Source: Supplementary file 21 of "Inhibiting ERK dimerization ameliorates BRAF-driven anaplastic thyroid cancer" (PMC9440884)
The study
The authors treat four human anaplastic thyroid carcinoma cell lines, two BRAF-mutant (8505c, OCUT2) and two RAS-mutant (CAL62, HTH83), with DEL-22379, an ERK dimerization inhibitor, or U0126, a MEK inhibitor, and examine signalling and tumour-related cell behaviour.

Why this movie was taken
It is one representative condition of the scratch wound assay (vehicle, DEL-22379 at 1 or 2.5 µM, or U0126 at 10 µM). The frames carry no labels; from file order this is probably CAL62 (K-RAS mutant) with U0126, but line and treatment are unsure. A confluent monolayer was treated with mitomycin C for 2 h to halt proliferation, scratched, washed and kept in 10% serum with the compound. Single panel, transmitted light, no fluorescent marker. 25 frames; recordings lasted about 20–24 h, exact interval not stated. No scale bar.

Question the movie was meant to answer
How do the cells at the edges of the scratch behave over time under this treatment, and how does the cell-free area change, if at all?

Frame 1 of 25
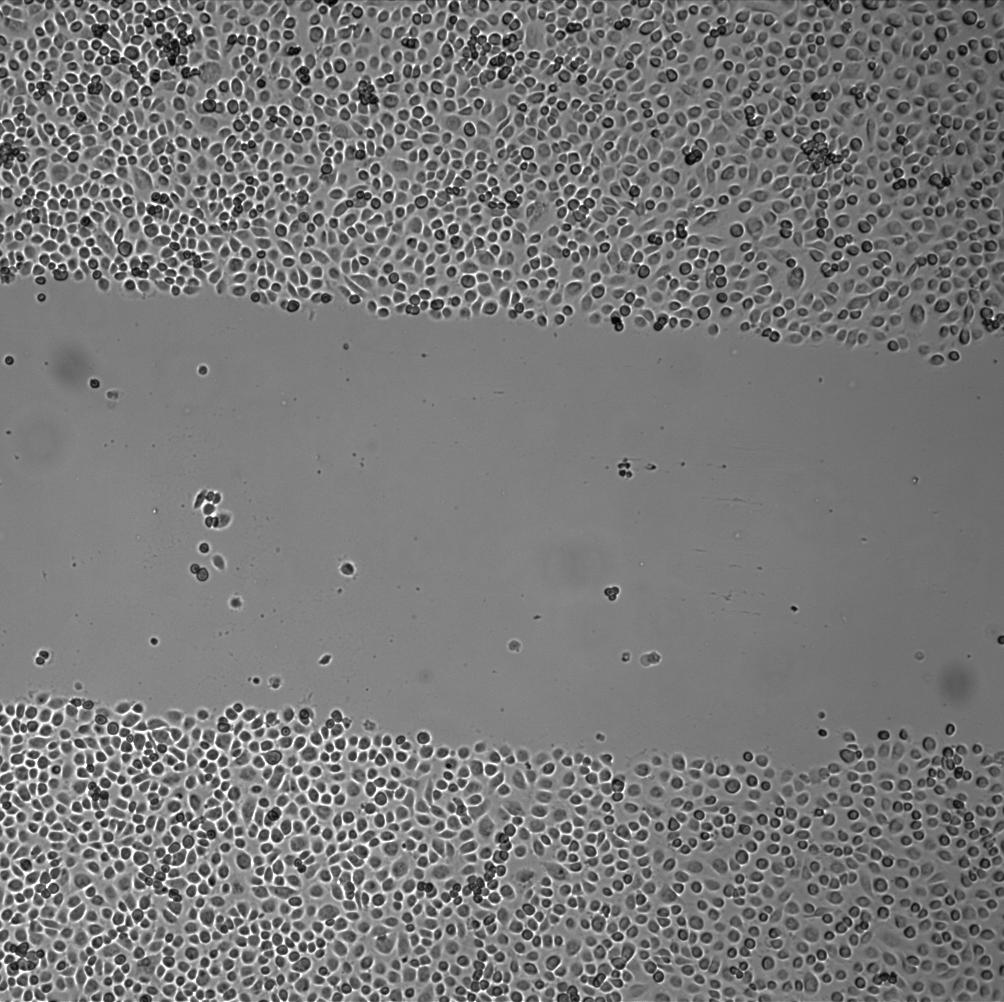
Two sheets of human anaplastic thyroid carcinoma cells face each other across a strip that the scratch has just stripped of cells. An edge cell that has lost its neighbours normally pushes out an actin-driven lamellipodium, builds new adhesions and crawls into the free space, and the followers move up behind it. In many epithelial and carcinoma cells, RAS–RAF–MEK–ERK signalling promotes this by speeding adhesion turnover, tuning myosin contractility and switching on motility genes. Mutant RAS (probably the case here, if these are CAL62) keeps the pathway driven, and U0126, the likely treatment, would block it at MEK. Since mitomycin C should have halted proliferation, advance of the edges will mostly report migration and spreading, with 10% serum still supplying motility signals.

For now the cells have barely responded. The sheets are densely packed with compact, polygonal to rounded cells, and darker, rounder cells sit singly or in clumps, probably loosely attached or dying. The margins are fairly even, and the edge cells are small and rounded, with no obvious broad lamellipodia, as expected soon after wounding. The gap spans roughly two-fifths of the field's height and holds only a few cells and small clusters, probably survivors or resettled cells, which could spread or migrate independently of the fronts.

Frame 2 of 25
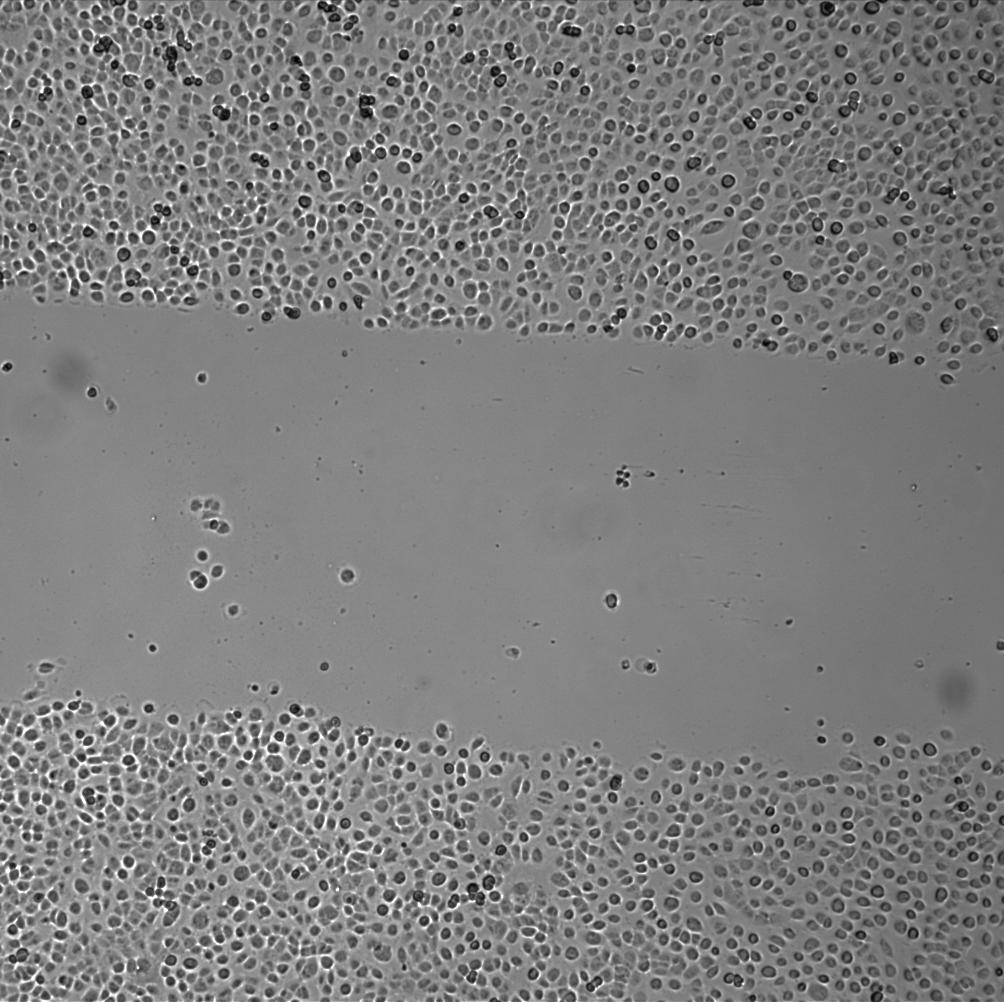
The edge cells are starting to respond to their free side, mostly by local spreading and mostly on the lower side. The debris fixed in the gap has shifted slightly with the field, and against it the lower margin has advanced about half a cell diameter while the upper margin has hardly moved, so the cell-free strip is barely narrower. Along part of the lower margin, faint thin veils now project into the gap, probably early actin-driven lamellipodia. A nearby pair of rounded cells has been replaced by an irregular, spread shape with a thin extension, so some cells can protrude under this treatment.

Behind the edges, many cells look flatter, with weaker bright outlines, suggesting that they are re-adhering and spreading after the scratch and wash, although a small focus change could add to this. Several dark clumps on the upper sheet have broken up or gone. Their cells probably detached or settled into the layer. The isolated cells in the gap remain mostly rounded and near their starting positions, so they contribute little to closure yet.

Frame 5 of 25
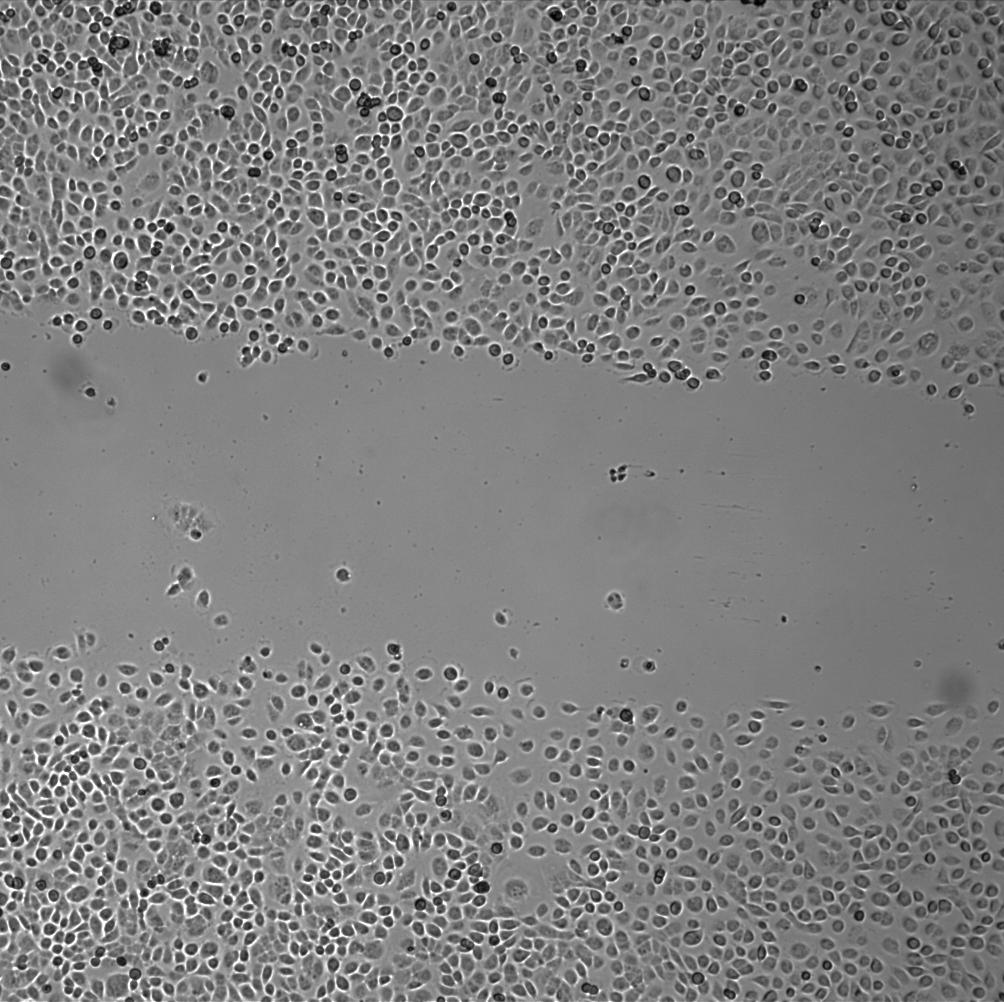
Both edges have moved from local spreading to real migration. Against the fixed debris, which has barely shifted, the lower front has advanced about three cell diameters and the upper front a little over one, so the gap is about a fifth narrower. With division presumably blocked, this probably comes from crawling and spreading.

The two fronts move differently. Behind the lower margin, cells have pulled apart and many are now oval or spindle-shaped, with some singles ahead. Leaders probably outpace followers while cell–cell contacts loosen, a mesenchymal-like style common in anaplastic carcinoma. The upper front stays more compact and bulges forward in small groups. Deeper in the lower sheet, neighbours have drawn back from one large, flat cell.

In the gap, one cluster has flattened into a granular patch and nearby cells have elongated, while other singles stay round. If U0126 is present, MEK inhibition has not abolished adhesion or motility. About 74% of the starting gap remains here, against 60–71% at the same frame in three companion movies that look like the same cell line, so any slowing is still modest.

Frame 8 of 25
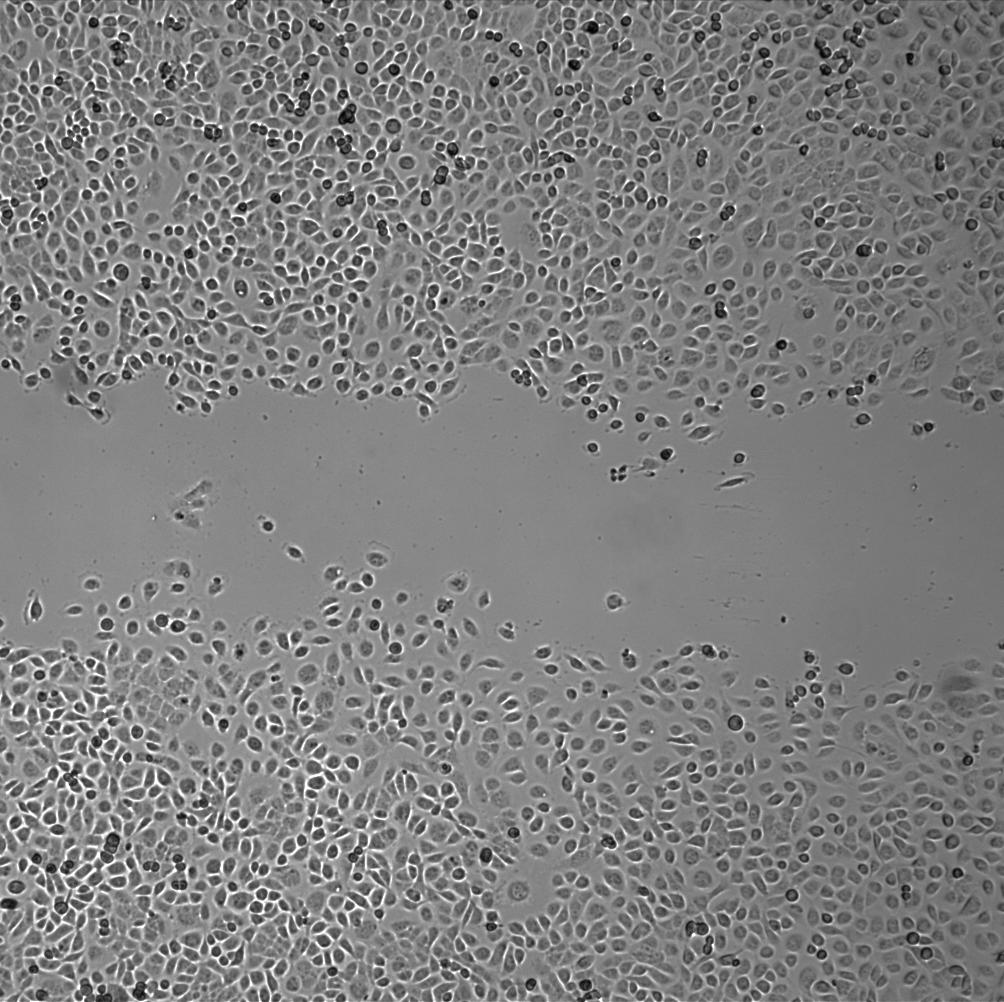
Migration is now in full swing at both fronts, and the upper one has sped up. Against the stationary debris, its left half has advanced two to three cell diameters, while the lower front has gained a similar distance in most places, leaving the gap about 30% narrower and roughly half its starting size. The single cells lead: the lower front sends a loose wedge of oval cells around the former gap survivors, with two scouts beyond it.

The upper sheet now sheds singles too, including an elongated spindle cell well ahead of it, so the earlier contrast between the fronts was partly one of timing. Behind both margins, cells are flatter and more spread, suggesting that followers move up and occupy the space leaders vacate. The granular patch in the gap has stretched into narrow and fan-shaped extensions, but one rounded survivor stays put, as does the large flat cell in the lower sheet; motility clearly varies between cells. If U0126 is present, these cells may still crawl through Rac- and PI3K-driven protrusion that does not strictly need ERK, though nothing here reports those pathways.

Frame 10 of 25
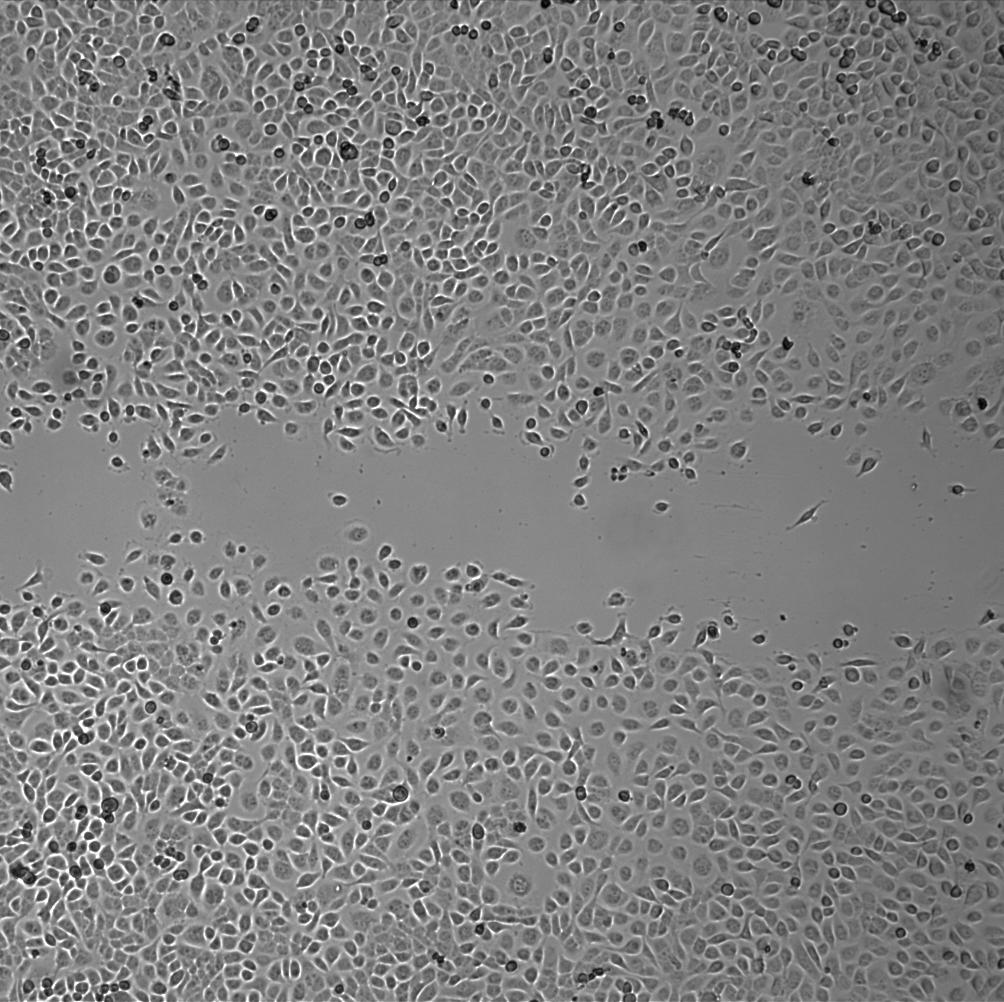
Closure is continuing at full pace, and cells behind the edges now clearly share in it. Relative to the stationary debris and survivor, both margins have advanced by roughly two to three cell diameters on the left, narrowing that stretch of the gap by about half. On the right the gain is smaller. In the lower sheet, a tight cobblestone patch several rows back has moved toward the gap by about two cell diameters while staying together. Followers therefore crawl too, and cohesion varies, with cells around this patch more separated.

Singles still lead. A broad, veiled cell ahead of the lower front has crept farther in, probably pulled by its lamellipodium, while the upper front sends out a short file and several spindle-shaped cells. On the left, the granular patch has resolved into separate flattened cells, so its earlier "extensions" were probably individual cells; with scouts from both sides, they almost bridge the gap.

If U0126 is present, MEK inhibition has not stalled migration, but closure is now clearly slower than in its companions: about a third of the starting gap is still open here, while three movies that look like the same line have at most about 5% left at this frame.

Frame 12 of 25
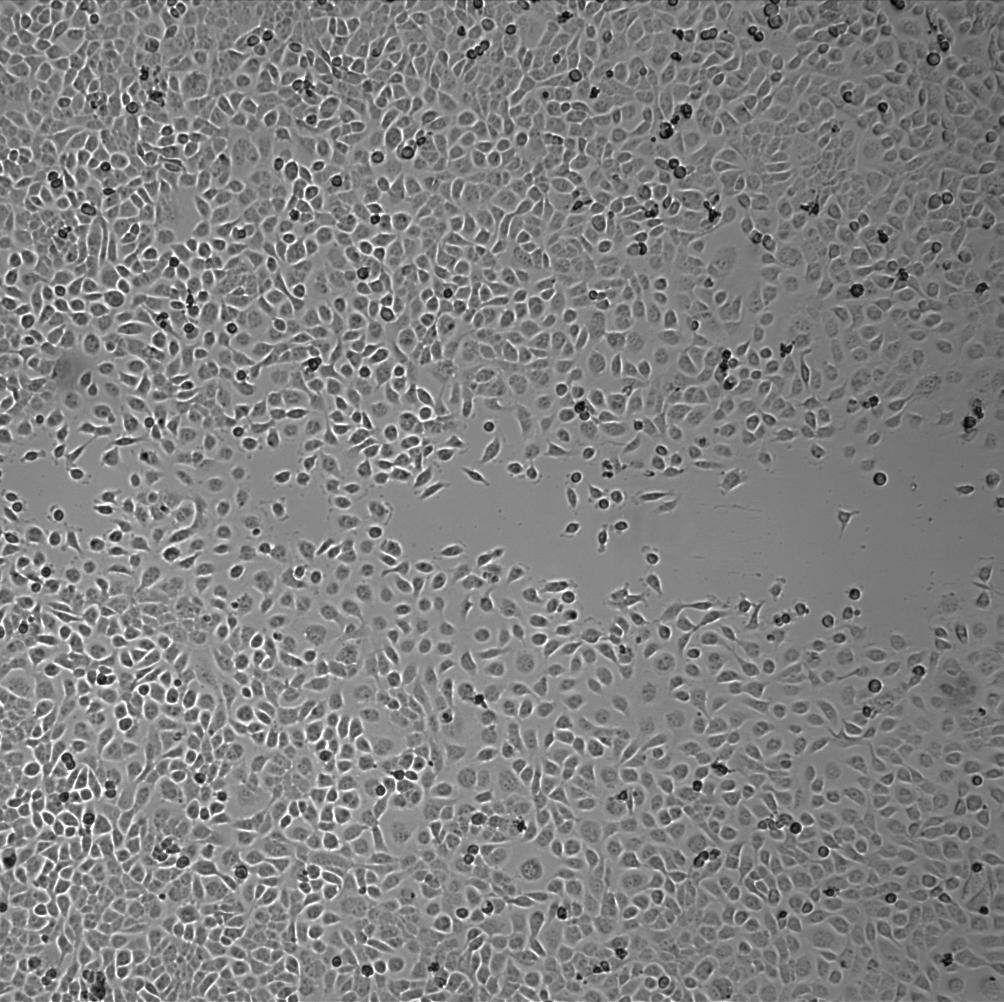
The two sheets have now made contact on the left. Fronts and scouts have met around the former survivor patch, breaking the strip into a small pocket at the far left and a long open stretch to the right. The bridge is a loose network of separate oval cells, one with a broad curved veil, so closure here is by intermingling singles rather than a cohesive seam. Whether contact stops their crawling cannot be judged yet.

On the right, both margins have gained only one to two cell diameters, and that part remains wide open. The lone spindle cell there has crept forward, rounded up and then become three-pointed, probably extending competing protrusions as it lost clear polarity.

Well behind the upper edge, thin, streaked areas are very spread cells, each with a visible nucleus; they were already there at frame 10 and have widened somewhat as their neighbours shift, so the sheet has not torn open. The large flat cell in the lower sheet, earlier called stationary, has slowly shifted gapward by nearly a cell diameter.

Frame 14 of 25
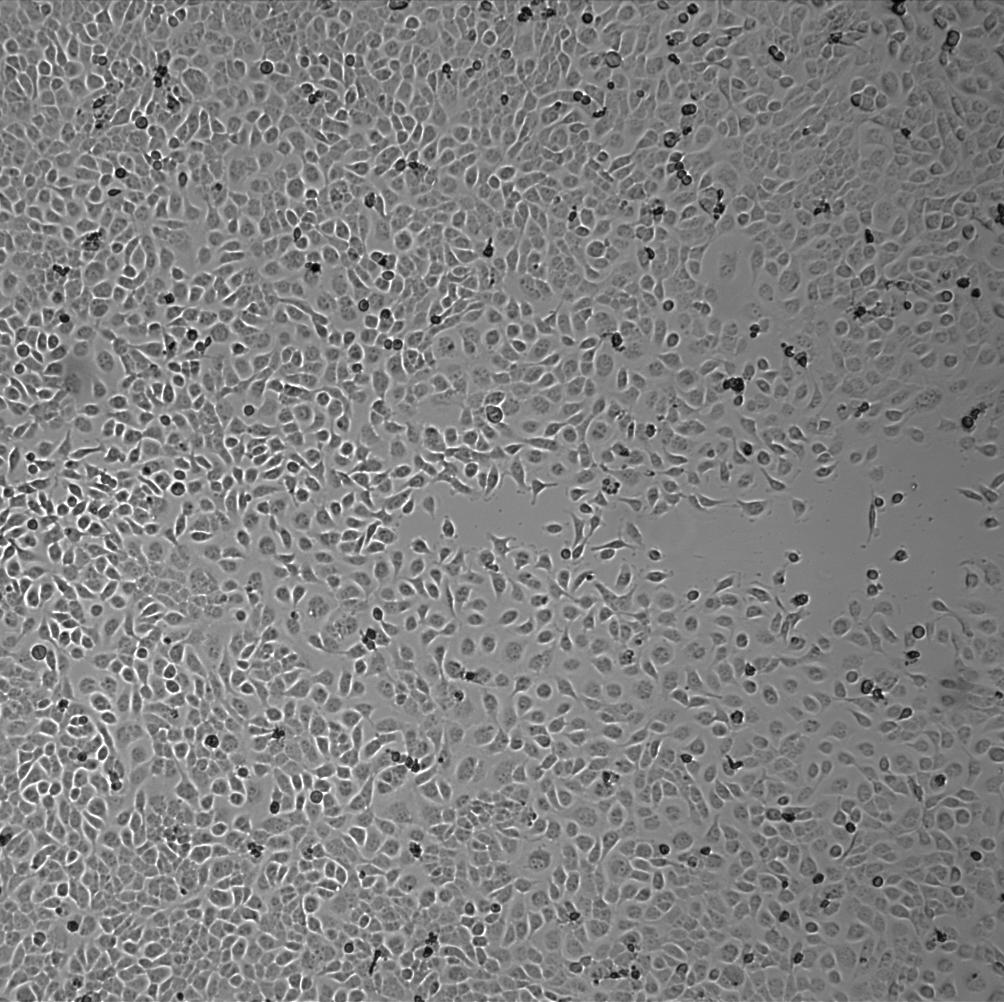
The left side has now closed: cells have filled the small pocket at the far left, leaving a single opening that tapers toward the bridge. Contact has not simply frozen the cells there. The loose network of oval cells has become more crowded, with smaller cells packed side by side, so followers probably keep pushing in and first-arrivals are squeezed as free space runs out.

Division is not completely silenced, though. One leader cell ahead of the upper front, a dark sphere at frame 12, split into a touching pair at frame 13, and the two daughters have now moved apart. At least this cell escaped or outlasted the mitomycin C block; a single division adds little to closure.

In the open stretch, the margins have gained about one cell diameter or less, and a second bridge is forming mid-gap. The former island of rounded cells there now lies among spindle and branched cells almost linking the fronts. A smooth patch behind the upper leaders could be bare substrate or one very thin cell. Further right, what is probably the three-pointed cell has stretched out along the axis across the gap, as if one protrusion has won and polarity has returned.

The very spread cells deep in the upper sheet persist.

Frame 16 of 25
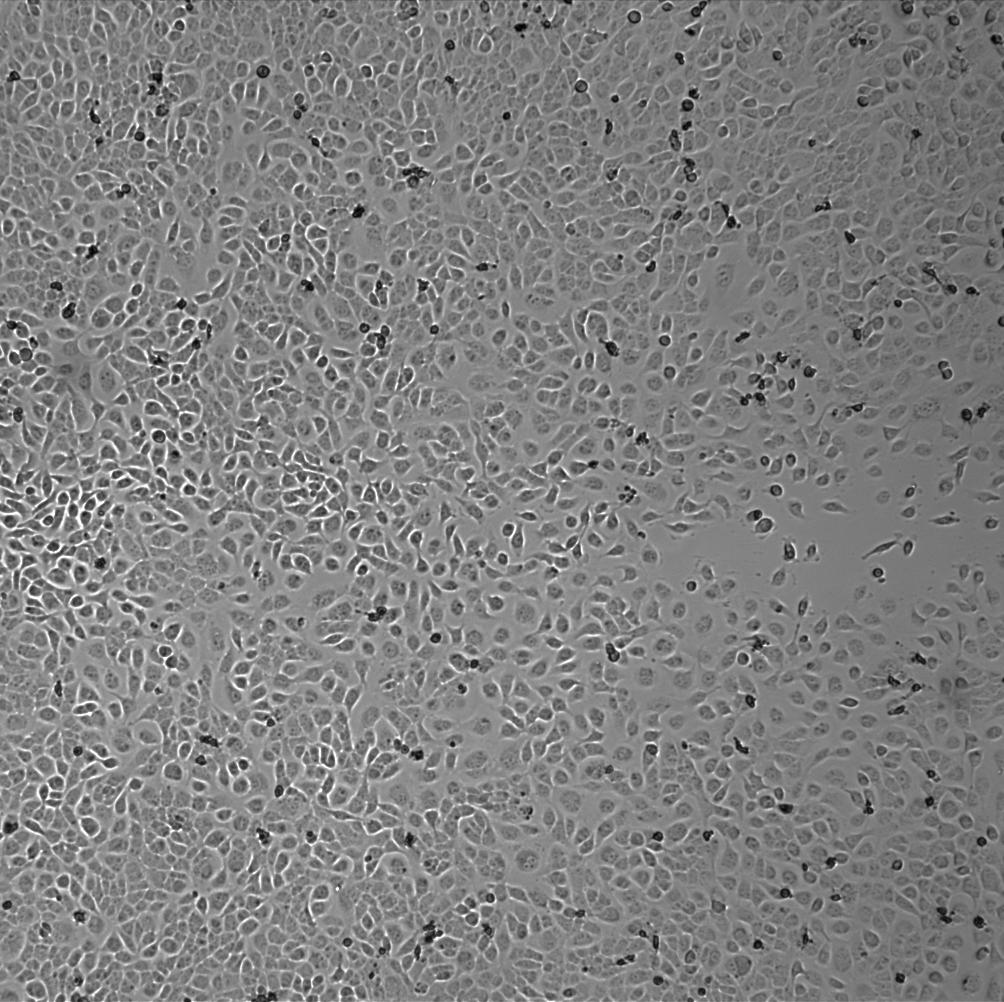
The fronts have joined through the middle of the wound, leaving one opening that tapers from the right. Its closed end has shifted by about a quarter of the field's width in two frames, far farther than either margin advanced. No cell travelled that distance: the nearly touching fronts merged along a long stretch, helped by the second bridge, so closure runs along the wound like a zipper. The smooth patch behind the upper leaders has narrowed as neighbours spread into it.

In the older closed region, oval and spindle cells still rearrange and crowd locally, while nearby cells in the upper sheet are flatter and more spread. Contact therefore has not stopped movement; with division apparently rare, cells probably redistribute from the sheets into the seam.

Where the gap is still wide, margins gained only about a cell diameter or two. Scattered singles lead, and a spindle cell, probably the one seen earlier, now lies obliquely, so its polarity has turned again. If U0126 is present, closure continues despite it.

